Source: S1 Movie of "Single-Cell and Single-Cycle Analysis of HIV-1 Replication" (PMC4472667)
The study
The authors use fluorescent reporter viruses and time-lapse microscopy to measure the timing of steps in the HIV-1 replication cycle in individual infected cells.

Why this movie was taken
It is one example of an individual MT4 cell (human T-cell line), immobilised on an adhesive-coated glass-bottom dish and infected with the dual-reporter virus HIV-1(MA-cherry/Nef:GFP). GFP replaces nef and reports expression from a completely spliced viral transcript; mCherry is embedded in Gag, near the end of its matrix (MA) domain, and reports expression from an unspliced, Rev-dependent transcript. The virus is limited to a single cycle and enters using VSV-G. Panels: GFP (upper left, green), RFP channel showing mCherry (upper right, red), DIC (lower left), overlay of the two fluorescent channels (lower right). The paper states imaging every 2-5 min. The printed clock, apparently hours:minutes after infection, runs from about 15:03 to 41:57. No scale bar is visible in the first and last frames.

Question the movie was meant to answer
When does each reporter become detectable in a single infected cell, and how does the brightness of each change over time?

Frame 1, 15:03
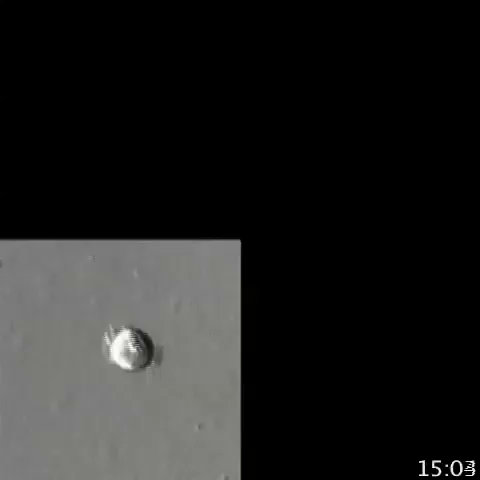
A single MT4 T cell is carrying, or about to establish, an HIV-1 genome that will turn it into a producer of viral protein. After VSV-G-mediated entry, the virus normally reverse-transcribes its RNA and integrates the DNA into a host chromosome, where host RNA polymerase II transcribes it from the LTR. Early on, the cell fully splices most viral transcripts; these leave the nucleus like ordinary mRNA and encode Tat, Rev and Nef. Tat boosts elongation in a positive feedback loop, while Rev must accumulate before it can export unspliced, intron-containing RNA, the template for Gag. Here GFP in the nef position reports the early class and mCherry within MA reports the Rev-dependent class, so the gap between their onsets should reflect the early-to-late switch. With replication limited to one cycle, any signal should trace to the initial infection.

At 15:03 the cell has a round, intact body with fine protrusions on its flank, as a living, active T cell would, and neither reporter is detectable. Reverse transcription or integration may be unfinished, or a provirus may already be transcribing too weakly to see; fluorophore maturation also delays detection. Darkness therefore sets a limit on reporter accumulation, and cannot show which upstream step the virus has reached.

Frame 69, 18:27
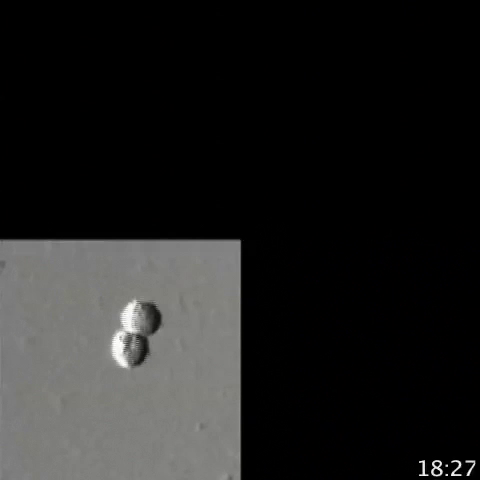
The infected MT4 cell has divided, so the host cell cycle is still running 18 hours after infection. It rounds up from about 16:15, carries small surface blebs through about 17:45, as cells in mitosis often do, and is a nearly smooth sphere by 17:54. It then elongates at 18:00 and is two abutting, smaller cells by 18:06, which are smooth and round by 18:12. A split within about six minutes, with no neighbour in view to drift in, makes cytokinesis by far the likeliest explanation, although chromosomes are unlabelled and the mitotic stages themselves are not seen.

Neither GFP nor mCherry is detectable in either daughter. Vpr is known from other work to arrest cells in G2; if this virus retains it, arrest had not taken hold in time to stop this division.

Division also matters for inheritance. A provirus integrated before that locus replicated would pass to both daughters, while one integrated afterward would probably reach only one. Whether one or both later express the reporters may help distinguish these, though silent proviruses or multiple integrations could confuse the answer.

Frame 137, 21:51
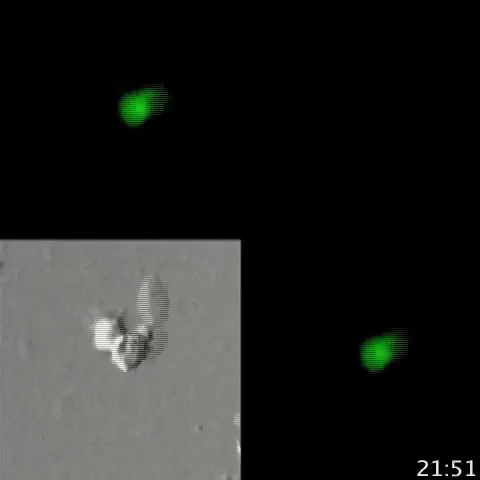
One daughter has begun visible early viral gene expression, so at least one provirus is probably active there, with completely spliced mRNA reaching the cytoplasm. GFP first lifts above background at about 19:51, is plainly visible by 20:06, gains faster and faster until about 21:00, then climbs at a roughly steady rate through 21:51. It fills the cell body and a trailing projection seen at 21:18, as expected for a soluble protein. The early acceleration fits Tat feedback, although fluorophore maturation would also make the first rise look slow; the later steady climb needs only constant synthesis of a long-lived protein.

The sister shows no GFP. This fits integration after the locus replicated, or viral DNA that passed to one daughter and integrated after division; a silent provirus in the sister remains possible.

mCherry is still undetectable, so Gag lags GFP by nearly 2 h already, probably while Rev accumulates, though slower maturation or lower sensitivity could contribute.

Both daughters elongate and extend protrusions, resuming T-cell motility; by 21:51 they have shifted, and the ghost outlines are blended frames, not a third cell.

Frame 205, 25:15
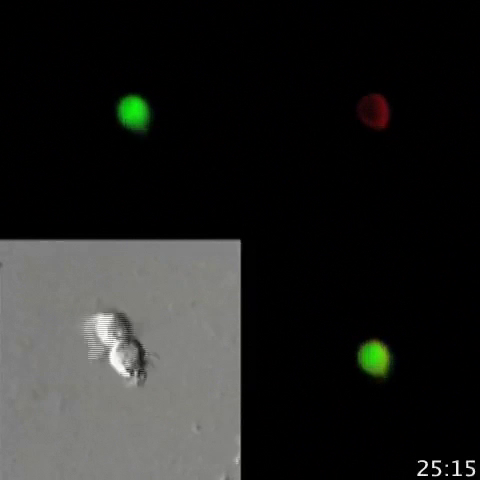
The GFP-positive daughter has entered the late, Rev-dependent phase, so unspliced viral RNA is now reaching the cytoplasm and being translated into Gag. mCherry is at background until about 22:20, detectable by 22:45, and stronger through 24:06 and 24:42. At matched brightness it trails GFP by about 2 h 45 min. Most of that lag is probably Rev accumulating to the level needed for export, with detection limits and maturation adding some.

GFP stops rising at about 22:20, some 20 minutes before Gag appears, slips by about a tenth, then stays flat to 25:15. Almost none of the cell is saturated at this stage, so the halt is not display clipping. Less completely spliced RNA being made as Rev exports it unspliced would explain the coincidence, although synthesis balancing loss is also possible.

The proteins also sit differently. GFP fills the cell, as a small protein able to enter the nucleus would, while mCherry forms a rim around a dim centre, probably the nucleus, which fits cytoplasmic and membrane-bound Gag. At 25:15 the rim is stronger on the side away from the sister, possibly Gag polarisation, but cell shape could also cause this.

The sister stays negative for both reporters and crawls around the nearly stationary producer.

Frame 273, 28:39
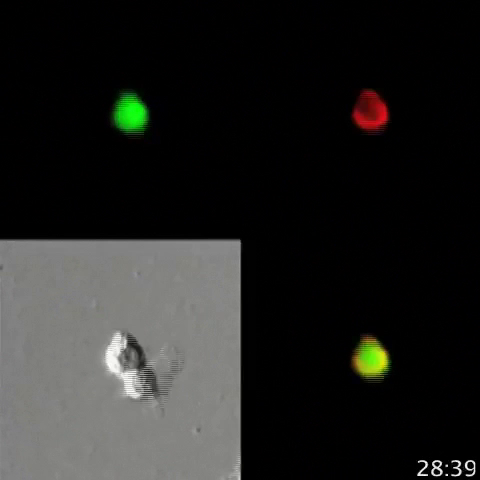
The producer daughter is now well into late gene expression: its mCherry more than doubles from 25:15 to 28:39, as expected if Rev keeps exporting unspliced RNA while Gag is made faster than it is lost. GFP leaves its plateau and gains about a third. Roughly half of that gain comes between about 25:42 and 26:00, when mCherry also jumps, so a focus or exposure change may explain the step. The slower rise afterward suggests that completely spliced RNA is still being translated, with GFP made slightly faster than it is lost.

Gag still surrounds a dim, GFP-filled centre, supporting nuclear exclusion. Its brighter side moves around the cell, however, and does not consistently face toward or away from the neighbour. That weakens my earlier suggestion of Gag polarisation; an off-centre nucleus in a turning cell is likelier. Individual assembly sites are not resolved.

The producer stays nearly in place and its outline remains intact, so Gag accumulation has not yet visibly damaged it. The unlabelled sister crawls around it, trailing ruffled protrusions. A second reporter-negative cell, flat and round, appears nearby at 28:06 and is gone by 28:12. A ruffled cell is attached to the producer before, during and after this brief visit, so the partner is probably still the sister, although an exchange cannot be excluded.

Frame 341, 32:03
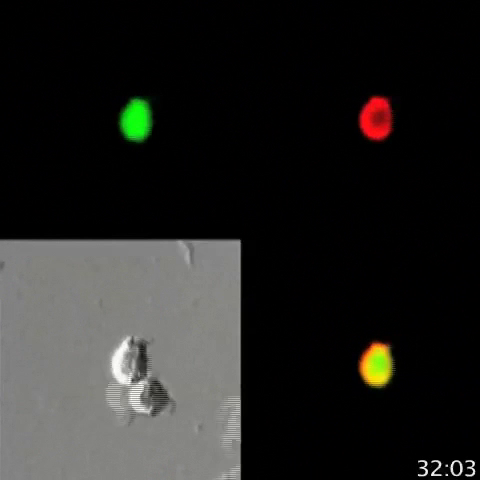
The producer is still making Gag faster than it loses it through degradation or any particle release, so Rev-dependent expression remains active about 9 h after mCherry first appeared. Total mCherry rises by about half from 28:39 to 32:03. The brightest parts of the cell begin to saturate from about 29:30, so this is a minimum. The centre also brightens and its dark area shrinks, probably because Gag-rich cytoplasm above and below the nucleus adds out-of-focus light, though some nuclear Gag cannot be excluded. GFP also gains about a tenth despite clipping, giving no sign that early-class expression has been shut down.

The neighbour repeatedly changes sides while touching the producer whenever sampled, extending ruffles and looped protrusions, yet shows neither reporter. This fits the single-cycle design, although any new infection might not yet be detectable. Env–CD4 binding could hold such cells together if Env is made here, but ordinary T-cell adhesion would also suffice. The producer remains intact and nearly stationary, and at 31:57 it puts out a short, Gag-rich, GFP-dim projection that is largely gone by 32:03. Its cortex is therefore active, with no obvious cytopathic change.

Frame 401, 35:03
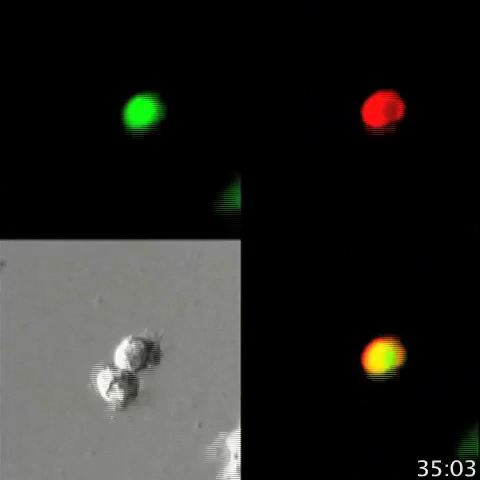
The new development is a second MT4 cell in early-class expression, passing in and out of view at the edge of the field among several cells that gather there. Its GFP is already strong at 32:54, when much of it is in view, then nearly gone by 33:03; GFP returns repeatedly and is bright again by 35:03. Each rise follows how much of a GFP-positive cell is visible, so nothing here dates its onset. Completely spliced viral mRNA is being translated there, or was recently, while mCherry stays at background. Whether all these appearances are one cell cannot be told. Late spread from the producer is unlikely given the single-cycle design.

The first producer keeps gaining Gag: its mCherry total rises by another fifth or more from 32:03, although part of the cell is saturated, and its GFP is steady or slightly higher. It extends a pointed, Gag-rich projection at 33:48 and keeps an intact outline. Its Gag-poor region shifts, is masked at 34:33, then reappears off-centre at 35:03. This favours a turning cell with overlying cytoplasm over Gag filling the nucleus. The ruffling neighbour remains in contact yet reporter-negative.

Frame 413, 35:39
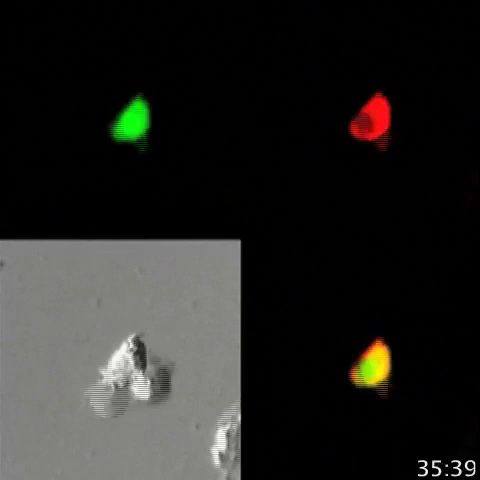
The Gag-loaded producer can still remodel itself. It puts out small surface points by 35:15, is compact again by 35:27, and is drawn into a tapered, polarised form by 35:39, probably through actomyosin activity, though pulling by its attached neighbour could contribute. Both reporters remain bright with no abrupt loss of soluble GFP, so the plasma membrane is probably intact. The Gag-poor, GFP-filled region is masked from about 35:18 to 35:33 and returns near the opposite side of the cell, further supporting a nucleus shifting within a turning cell. Gag outlines the tapered tip more strongly than GFP, as membrane binding would predict, but assembly is not resolved.

The second GFP-positive cell is gone by 35:12. A trace of GFP returns at the edge at 35:24-35:27, so it most likely moved just out of view, although lysis is possible. The cell left at the edge lacks clear GFP but gives a trace of signal in the mCherry channel at 35:12-35:21 and 35:36-35:39, only a few percent of the producer's. That could be autofluorescence or a little captured viral material, and is too weak to read as Gag expression.

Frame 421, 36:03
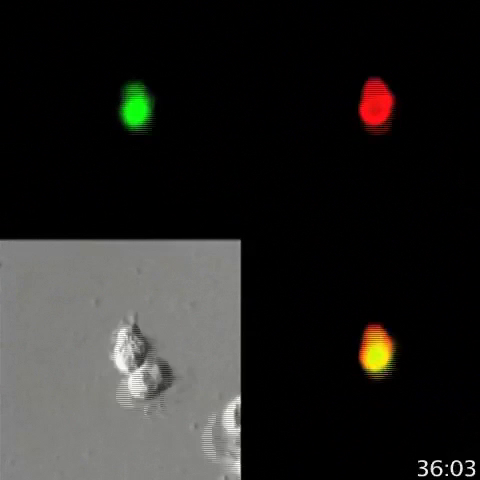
The producer is switching between compact and polarised shapes within minutes, so its cytoskeleton is still dynamic about 13 h after mCherry first appeared. At 35:42 it carries a short tail beside its neighbour; it is compact by 35:48, then extends a new projection on the side facing away from the neighbour by 35:54, which broadens by 36:00. Direct pulling by the neighbour therefore explains this projection poorly, and the producer's own actin and myosin are the likelier drivers. It also shifts slightly toward this projection, but too little to say whether it is a leading edge or a uropod.

By 36:00, GFP is strongest in the rounded end near the neighbour, probably where the nucleus and most cell volume lie. Gag dominates the narrower end, as expected if it lines the membrane there, although partly saturated mCherry would also hide thinning that dims GFP. In polarised T cells, Gag is known to gather at the uropod (PMC2965768), but no uropod marker is present here. Overall, neither reporter drops abruptly, so lysis is unlikely. The neighbour again changes sides and shows no reporter. The cell at the edge has no GFP, and its trace of mCherry-channel signal fades to background by 35:48.

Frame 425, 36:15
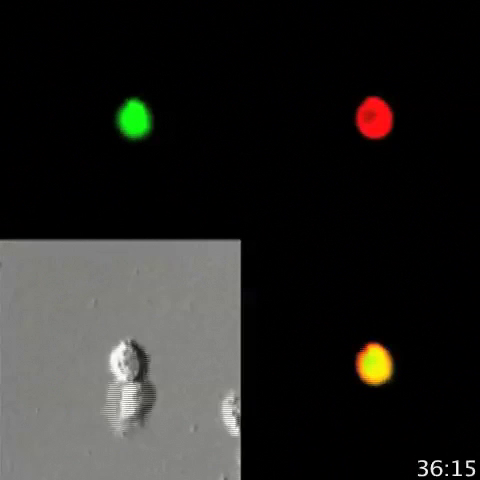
The producer has withdrawn its projection and rounded up, so its polarised shape lasted only minutes and did not become sustained migration. By 36:06 only a short corner remains, displaced to one side of the former tip, and by 36:12 the cell is nearly round and has settled slightly back toward its neighbour. This argues against a stable leading edge and fits brief cycles of actin-driven extension and actomyosin contraction, although neither is labelled.

GFP is dim in the remaining corner but fills most of the rounded cell, which suggests that its earlier unevenness came mainly from a thin projection rather than protein loss. The Gag-poor, GFP-filled area is masked at 36:06 and returns off-centre by 36:12, again fitting a nucleus seen through varying amounts of Gag-rich cytoplasm. Both reporters stay bright, so lysis remains unlikely.

The neighbour stays in contact while its looped protrusions give way to a trailing sheet. It and the edge cell remain reporter-negative.

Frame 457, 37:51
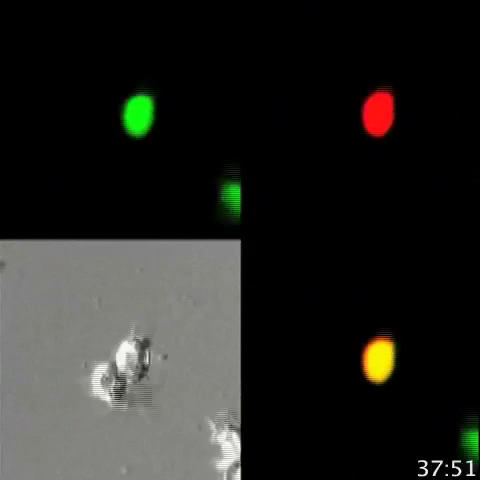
The producer still carries both proteins in an intact cell and repeatedly pushes out and withdraws lobes on different sides. A small side lobe at 36:30 gives way at 36:36 to a broad one on the opposite flank, rich in Gag and dim in GFP, which is gone by 36:42. Further lobes stand out at 37:06 and 37:24, and one on the other side at 37:30 is withdrawn by 37:39. Smooth retraction without loss of soluble GFP fits cortical actin remodelling better than membrane rupture. The Gag-poor, GFP-filled area is off-centre at 36:48, masked at 37:18, visible again at 37:42 and masked at 37:51, so the masking reverses within minutes and need not reflect added Gag. In fact the mCherry total is now flat, after about 12 h of rise; synthesis may balance loss, though clipping could hide a small gain.

A GFP-positive cell without detectable mCherry shows briefly at the edge at 37:21-37:27 and enters from 37:39. If it is the one last seen at 35:09, this supports movement out of view over lysis; if it is also the one already bright at 32:54, its Gag lag is nearly 5 h, well beyond the first producer's. Its identity is unknown, however, so a different infected cell is equally possible. The neighbour swings repeatedly around the producer while staying in contact and reporter-negative.

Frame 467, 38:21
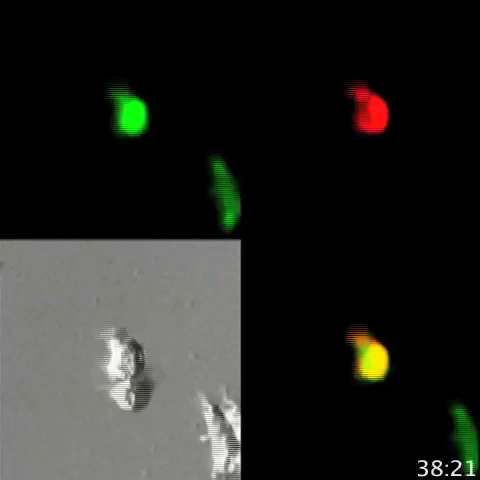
The producer is still sending out and withdrawing protrusions within minutes, each carrying Gag. A blunt side lobe stands out at 38:06 and is largely drawn back by 38:12, as a Gag-rich tip forms away from the neighbour; by 38:21 a projection points to one side of that tip. GFP dims in these extensions but stays bright in the body, so repeated cortical remodelling without membrane rupture remains the best reading.

The Gag-poor, GFP-filled area, masked at 37:51, reappears by 38:12 and lies off-centre at 38:21, again as expected for a nucleus in a turning cell. The similar band at 38:06 could be the nucleus or just a thin neck beside the lobe.

The second GFP-positive cell, now mostly in view, is elongated and motile. It lacks detectable mCherry throughout its visible length, so Gag hidden outside the field is a less likely explanation. It has made early-class product but little or no Gag; its GFP is dimmer than the producer's, perhaps reflecting more recent onset or weaker transcription. The neighbour remains attached and reporter-negative.

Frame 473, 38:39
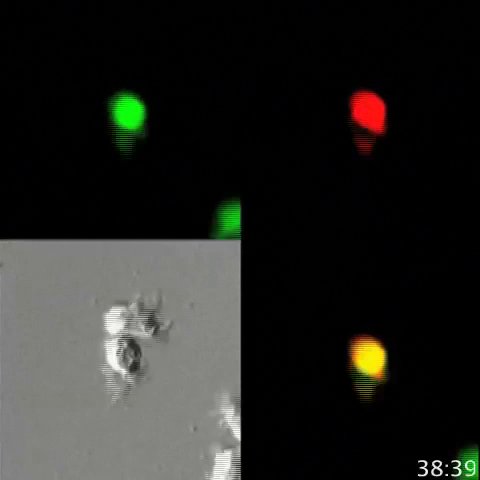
The producer briefly separates its contents along a stretched axis, then rounds up, showing that heavy Gag accumulation has not frozen its cytoskeleton. At 38:24-38:27 it ends in a Gag-rich tip, joined to the bright body by a GFP-filled, Gag-poor region. The tip is also thin yet rich in Gag, so thinness alone cannot explain that gap; this favours the nucleus, perhaps displaced into the projection, over the thin neck I considered earlier. By 38:30 the cell is round and the gap is masked. A Gag-rich corner grows by 38:36, and a new extension begins at 38:39, where it looks faint only because that frame blends two time points.

This new extension again faces away from the neighbour, which has meanwhile moved to the producer's other side. Contact might bias where the producer protrudes, but this could be coincidence. Both reporters stay bright, arguing against lysis.

The second GFP-positive cell nearly leaves, then a more compact, brighter one is at the edge by 38:36. If it is the same cell, rounding could explain the gain without new expression. It still lacks detectable mCherry, and the neighbour lacks both reporters.

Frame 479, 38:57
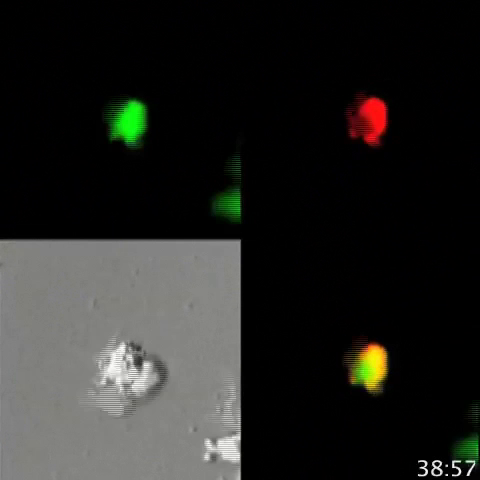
The producer moves its nucleus-like region into a new projection, then breaks that shape into several smaller lobes, so its cortex is still being remodelled. By 38:42 the projection away from the neighbour is full-sized, with a Gag-rich tip beyond a GFP-filled, Gag-poor region. By 38:48 the tip has shortened and lost brightness, and by 38:54 short, uneven lobes flank the Gag-poor region, which stays visible throughout. Its persistence next to a changing tip further favours a displaced nucleus over a thin neck. Contractile blebbing could produce these lobes, possibly an early stress sign, but earlier protrusions reversed and GFP stays bright, so lysis is not indicated. The mCherry total is now about a tenth below its level near 37:30 while GFP is not, the first hint that Gag loss may be overtaking synthesis, although changing shape and clipping make so small a drop uncertain.

The neighbour moves around to the producer's flank, and the later lobes are not clearly opposite it, weakening the idea that contact directs protrusion. It remains reporter-negative. The second GFP-positive cell partly leaves and returns, still without detectable mCherry; its changing GFP mostly reflects how much is in view.

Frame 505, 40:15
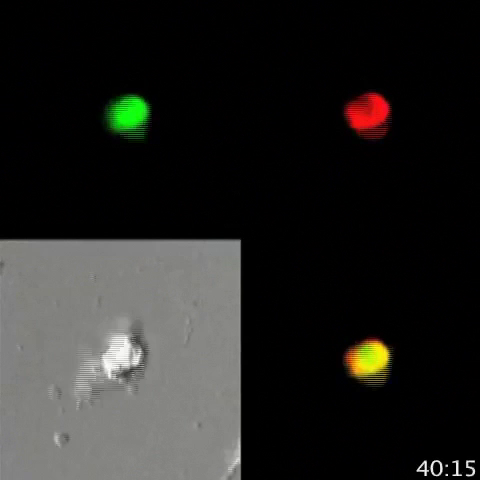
The producer has resolved its uneven lobes and then built new ones, so these were reversible and fit ordinary cortical remodelling better than the early stress sign I raised. It is compact by 39:09, then at 39:18 spreads a broad, GFP-filled, Gag-poor flank on the side away from the neighbour. It extends one small Gag-containing protrusion beside the neighbour at 39:24, and is a smooth oval at 39:36. By 39:48 two Gag-rich, GFP-dim projections leave a round body, another stands out at 40:00, and by 40:15 the cell is nearly round again. The 39:24 protrusion further weakens any rule that it protrudes away from contact.

At 39:48-40:03 the Gag-poor, GFP-filled area stays in the body, so the probable nucleus does not always follow a projection. The projections are probably thin and membrane-rich, which would favour Gag over soluble GFP. GFP holds steady, arguing against lysis about 17 h after mCherry appeared. The mCherry total stays about a tenth below its level near 37:30, so Gag is no longer accumulating.

The reporter-negative neighbour is distinct until 39:54, then lies over or against the producer from about 40:00 and is hard to separate from it. The second GFP-positive cell has left by 39:09, apart from a trace at 39:48-39:51, so its Gag onset remains unknown.

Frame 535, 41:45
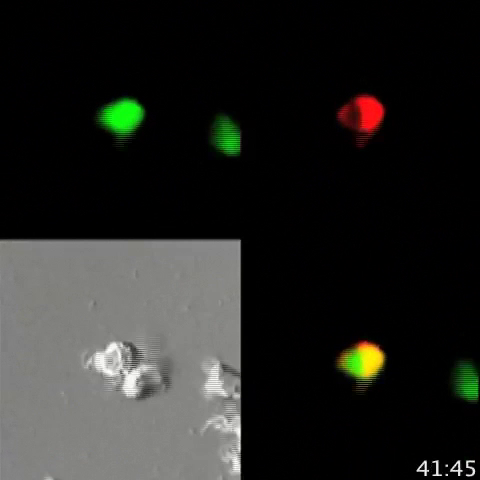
The producer stays intact and motile at its cortex almost 19 h after mCherry first appeared, but its Gag load is now falling. By 41:45 the mCherry total is about a fifth below its level near 37:30, while GFP is unchanged, so neither lysis nor a general loss of focus explains it well. Particle release or Gag breakdown outpacing synthesis would fit, as would mCherry bleaching; none is reported directly.

The cell is a smooth oval at 40:30, then puts out small Gag-rich, GFP-dim tips at 40:45 and 40:57. From 41:06 a Gag-poor, GFP-filled region lies between its Gag-rich body and an extension, and by 41:30-41:45 it is wide and ends in a taper. That region was masked at 40:30, so its return again fits a shifting nucleus.

The neighbour is distinct again by 40:18, so it had probably been overlapping the producer at 40:15. It keeps circling and stays reporter-negative. A flat, round, reporter-negative cell crosses the field by 41:00 and is gone by 41:15. It is probably loosely attached or dying and drifting passively.

A GFP-positive cell is back at the edge at 41:03-41:09 and again from 41:15, still without detectable mCherry. If it is the one already bright at 32:54, its Gag lag exceeds 8 h, against under 3 h in the producer; low Rev or a defective provirus could explain this.

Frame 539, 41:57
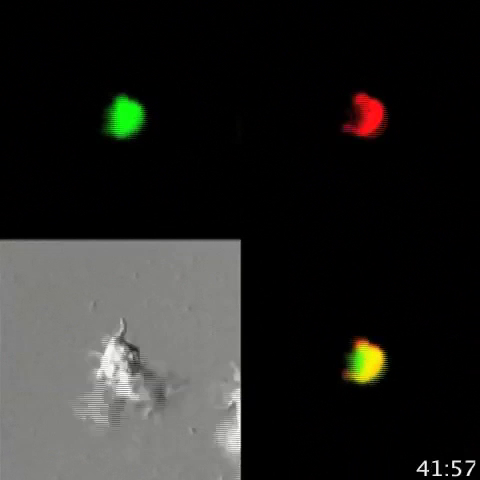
The producer ends the movie still remodelling its cortex, with both viral proteins retained about 19 h after mCherry first appeared. It withdraws the tapered end by 41:48 while a small Gag-rich tip stands out on another side; by 41:54 that tip is gone and two new bumps flank the Gag-poor, GFP-filled area. Gag now forms a crescent around that area, again fitting an off-centre nucleus.

A thin finger appears beyond one of these bumps by 41:54, without detectable reporter. It may be too thin to show signal, or may belong to the reporter-negative neighbour, which shifts along the producer's flank while remaining in contact.

The second GFP-positive cell has left by 41:48, so its Gag onset stays unresolved. In the producer, then, GFP became visible near 20:00 and mCherry near 22:45. GFP rose steeply, stalled at about 22:20 as Gag was about to appear, then crept up from about 25:40. mCherry climbed for about 12 h, levelled off from about 35:00, and ends about a fifth below its level near 37:30 while GFP holds. No lysis is visible.

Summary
HIV-1 expresses its genome in two phases: completely spliced transcripts first, then unspliced transcripts whose export needs accumulated Rev. At 15:03 the MT4 cell shows neither reporter; it rounds up, then very probably divides at 18:00-18:06. One daughter makes measurable GFP by 19:51 and plain GFP by 20:06, so completely spliced RNA is being translated, and detectable mCherry by 22:45, reporting Gag from Rev-exported RNA. GFP fills this cell, while Gag surrounds a Gag-poor area that is probably the nucleus. GFP stalls at about 22:20, then creeps up from about 25:40. mCherry climbs until about 35:00, stays flat to about 38:00, then falls by about a fifth while GFP holds. The sister shows neither reporter, although its identity is slightly less certain after 28:06, and a reporter-negative neighbour circles the producer to the end. From about 32:00, and often after 35:15, the producer extends and withdraws protrusions and its probable nucleus shifts. It remains intact at 41:57, about 19 h after mCherry appeared. Reverse transcription, integration, Rev, and particle release are not visible.

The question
The movie answers this for one cell. At matched brightness, GFP appears at 19:57-20:12 and mCherry at 22:45-22:54, a lag of about 2 h 45 min. In an example movie with the two colours swapped, the nef-position reporter also leads, by about 2 h, so fluorophore maturation does not explain the order. GFP accelerates until about 21:00, climbs steadily, then stops at about 22:20 with almost none of the cell saturated, so the stall is real; it later gains more than half again. mCherry rises more gradually and more than doubles between 25:15 and 28:39. From about 29:30 parts of the cell saturate, so later totals are minimum values, but the plateau and late fall still show. A joint step in both reporters around 26:00 is probably focus or exposure. A second GFP-positive cell, already bright at 32:54, moves in and out of view without detectable mCherry, so its onset times remain unknown.

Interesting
1. After the division, only one daughter switches on the reporters. Integration after the locus replicated, or after division, could explain this; so could a silent provirus. I am confident of the asymmetry while the sister can be followed, but not of its cause. Tracking many pairs, then testing sorted sisters for proviral DNA and reactivation, would separate these.

2. GFP stalls about 20 minutes before Gag becomes visible, and mCherry falls late while GFP holds. Rev diverting RNA from complete splicing could cause the stall; release, breakdown or bleaching could cause the fall. The changes are measured, their causes guesses. Counting both RNA classes in single cells, blocking release, and a bleaching control would test them.

3. Producer protrusions are often Gag-rich and GFP-dim, as at 36:36 and 40:00. Membrane-bound Gag in thin extensions is likely, and Gag is known to gather at the uropod of polarised T cells even without Env (PMC2965768), but partly saturated mCherry could exaggerate the difference. Unsaturated confocal imaging with membrane, nuclear and uropod markers would test it.

4. A reporter-negative cell stays with the producer for hours. Env–CD4 binding could hold it, if this virus makes Env, but ordinary adhesion is equally plausible. The contact is clear, its cause a guess. Comparing contact times with Env-deleted virus, CD4-blocking antibody, and uninfected pairs would test this.

